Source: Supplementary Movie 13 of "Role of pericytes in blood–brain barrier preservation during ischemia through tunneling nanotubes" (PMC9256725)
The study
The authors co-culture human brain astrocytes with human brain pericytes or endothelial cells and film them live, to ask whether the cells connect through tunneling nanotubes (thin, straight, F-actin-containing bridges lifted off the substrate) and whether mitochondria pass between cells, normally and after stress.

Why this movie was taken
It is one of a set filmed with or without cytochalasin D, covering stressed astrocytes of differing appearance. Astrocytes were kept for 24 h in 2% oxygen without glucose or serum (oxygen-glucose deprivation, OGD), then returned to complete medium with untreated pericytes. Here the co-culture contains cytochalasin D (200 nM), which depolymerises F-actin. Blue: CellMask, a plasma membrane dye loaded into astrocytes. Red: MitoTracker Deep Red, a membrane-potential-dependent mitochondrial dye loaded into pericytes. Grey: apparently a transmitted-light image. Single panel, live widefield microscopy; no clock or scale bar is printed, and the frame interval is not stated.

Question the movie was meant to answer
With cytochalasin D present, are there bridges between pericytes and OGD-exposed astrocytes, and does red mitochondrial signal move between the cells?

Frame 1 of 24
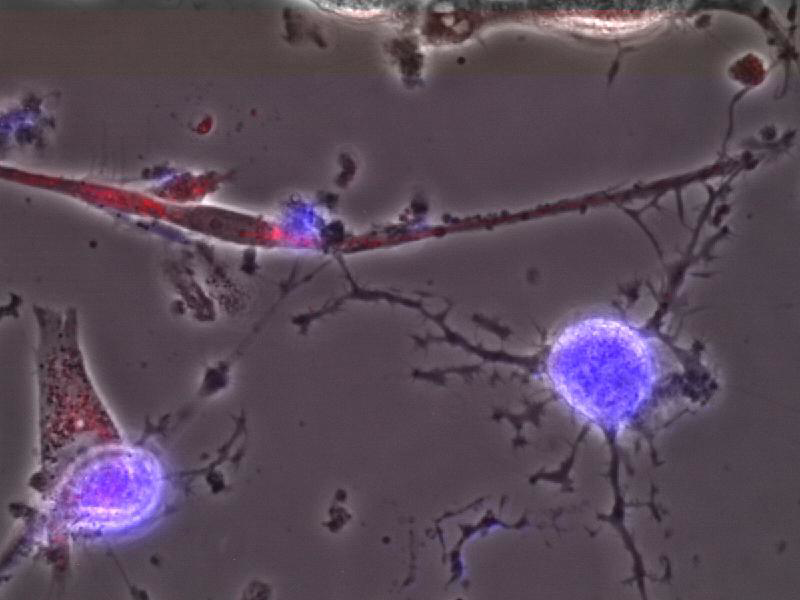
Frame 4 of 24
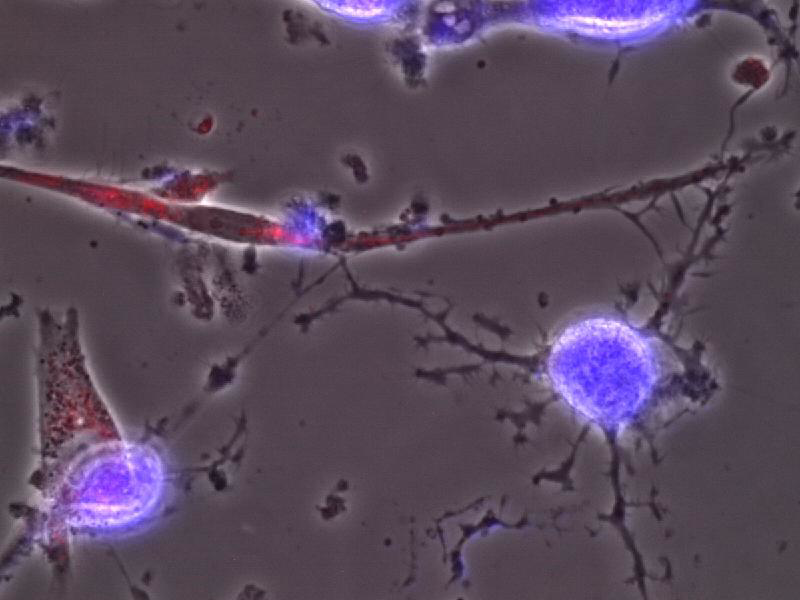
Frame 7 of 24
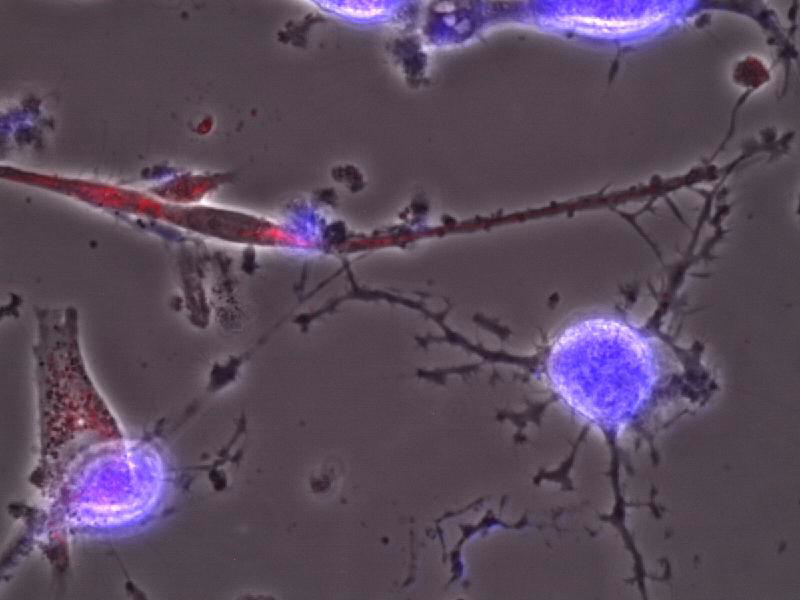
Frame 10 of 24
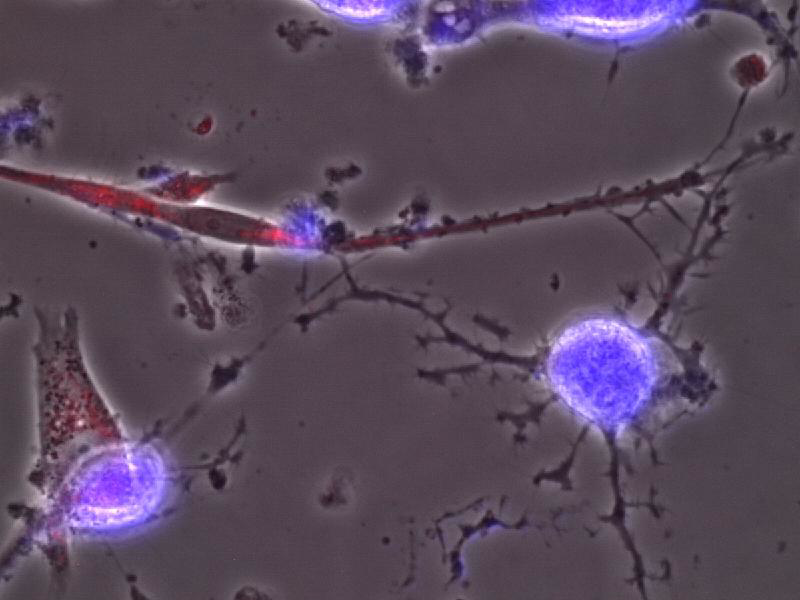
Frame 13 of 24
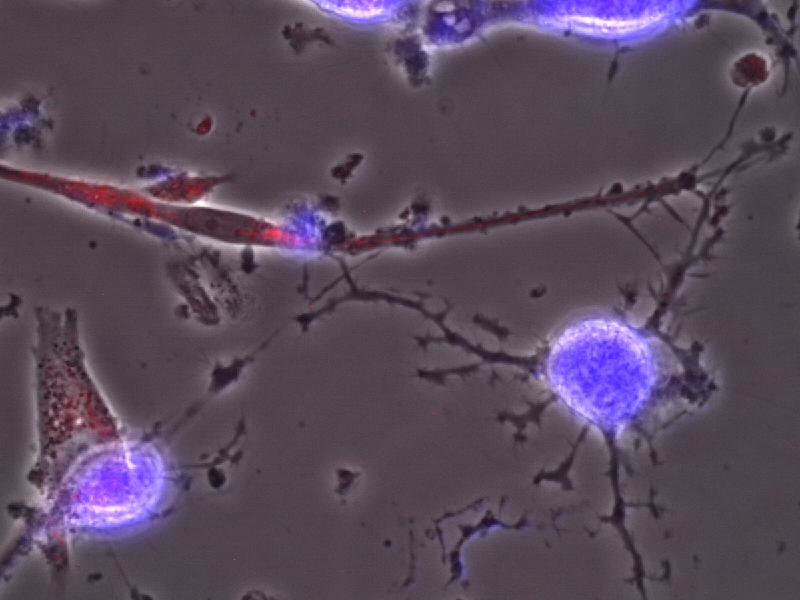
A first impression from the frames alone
Pericyte retraction under cytochalasin D leaves thin nanotube-like tethers. Seen: the process shortens, fastest in frames 4-7, then stops by about 13-16. Fine threads remain between its tip and the astrocyte's branch, and the stalk to the MitoTracker-positive body lengthens and straightens. Established: cells that separate after contact can leave thin membrane tethers. Inference: links resembling nanotubes could arise here by withdrawal, a route that may need less actin assembly than outgrowth, so an F-actin drug might remove one class of bridge while creating another. Bridge counts could then mislead.

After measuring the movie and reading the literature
Retracting pericyte process leaves thin connecting threads
In one actin-drug-treated culture, a pericyte's long arm pulls back a short way and is left joined by a thin thread to a neighbouring cell's branch, but the same kind of event occurs in one of the paper's drug-free movies, so this looks like ordinary retraction and gives no evidence for a bridge class made by the drug.

What could not be tested comes first. Dye continuity, F-actin, lift from the substrate and event rates cannot be read from these movies, and my colour test for the threads' cell of origin failed its positive control. The threads are therefore not shown to be nanotubes, and a drug effect is untested.

The first reader saw a pericyte process draw back in cytochalasin D, leaving fine threads to an astrocyte branch, and proposed that an actin drug might remove one kind of bridge while creating another.

The movement is real, in one process. Its thick end moves from x = 754 to about 690 px, fastest in frames 4-7, stopping at about frame 14-16. A spot beside it moves under 2 px. The stalk to a round red body straightens and lengthens from 76-80 to 112 px while the body stays in place. A dark line joins the withdrawn tip to the astrocyte branch, at 17-29 grey levels against background lines averaging under 1.

Several results limit this. The most conspicuous line, along the astrocyte branch to its distal pad, is partly visible in frame 1 and is merely uncovered. The tip-to-branch thread is the better candidate, but its measuring station lies on the shaft before frame 7, so the data cannot say whether it was newly drawn or was an older fibre exposed by a receding thickening. Segments beyond the tip in frames 2-4 favour an older fibre.

The useful comparison is Movie 11, without the drug. A thick red process touching an astrocyte withdraws, by 68 px between frames 74 and 88 in the span where my detector worked, and two or three fine threads remain. Thus the drug is not needed. The count is one of two drug movies and one of two drug-free movies in the OGD set, the negatives judged by eye, so nothing follows about rate.

The paper pictures both events without describing them. Figure 5 A4 is this movie, with its inset elsewhere and the statement that the drug abolished nanotubes. Figure 5 A2 is Movie 11, where the process that later withdraws appears to be the structure marked as a nanotube.

Links drawn out by separating cells are established: 95.4% of nanotube events in uninfected Vero cells (PMC5357912), with dislodgement one of two accepted formation modes (PMC13237313). Actin-drug counts in the papers opened go down, not up. What is left as new is one such withdrawal with cytochalasin D present: a known kind of event, useful mainly as a caution about scoring bridges from stills.

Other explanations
(1) Pre-existing astrocyte branch or spikes uncovered as the tip leaves. FOR: the lower line alongside the tip is in frame 1, and the branch-to-pad line keeps its place. AGAINST, for the tip thread only: it lies where the thick shaft had been and ends at the tip. About 85% for the main line, about 30% for the tip thread. (2) A thickening sliding back along a fibre that was already there, with no new tether. FOR: line segments beyond the tip in f2-4 images and at the distal station in f2-4 (7, 15, 6 grey levels); in Movie 11 separate threads diverge at the tip as soon as it recedes. AGAINST: nothing decisive. About 40%, overlapping with the retraction account. (3) A true open nanotube made by separation. No test available; about 10%. (4) Drift, focus or display artefact for the shortening: rejected by; under 3%. (5) A specific effect of cytochalasin D: the drug-free event argues against necessity, but n = 1 in each condition cannot exclude a change in rate; about 10%.

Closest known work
Nearest: PMC5357912 (opened, keyword passages): in Vero cells nanotubes are drawn out when touching or daughter cells move apart (Pattern A, passive), 95.4% of events in uninfected controls and 63.7% after vaccinia infection. Same: thin links made by separation. Differs: whole cells moving and not a process withdrawing, other cell type, no actin drug. PMC13237313 (opened, keyword passages): review naming protrusion and cell dislodgement as the two formation modes and stating that cytochalasin D or latrunculin lowers nanotube numbers in several models. PMC12587739 (opened): cytochalasin B reduces nanotubes in U87 cells. PMC5485076 (opened): 50 nM cytochalasin D abolishes nanotubes between PC12 cells. PMC6627088 (opened): no matching passage. PMC9256725 is the source. Left as new: only that one such withdrawal occurs in pericyte-astrocyte culture with cytochalasin D present. No paper found tests withdrawal-made bridges under the drug, in an openly licensed, title-and-abstract search.

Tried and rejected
Drift as the cause (rejected). Colour excess along threads to assign cell of origin: the positive control, the red shaft, gave no excess (-2.1), so the test is void. 'Distal thread' station: 7 to 15 levels in f2-4 but about -18 to 0 in the other frames, offset from the line; not used as evidence of continuity. Lower-branch station before f5: negative, confounded by bright halo; its presence in f1 rests on images. Movie 11 tip detector: saturated at the axis end up to f72 even though images show the thick tip already receding by then, so only f74-88 is quoted; an earlier figure of over 110 px was withdrawn, and the movie drifts about 13 px overall, roughly 2 px over the quoted span. Movies 14 and 16 as controls: uninformative.

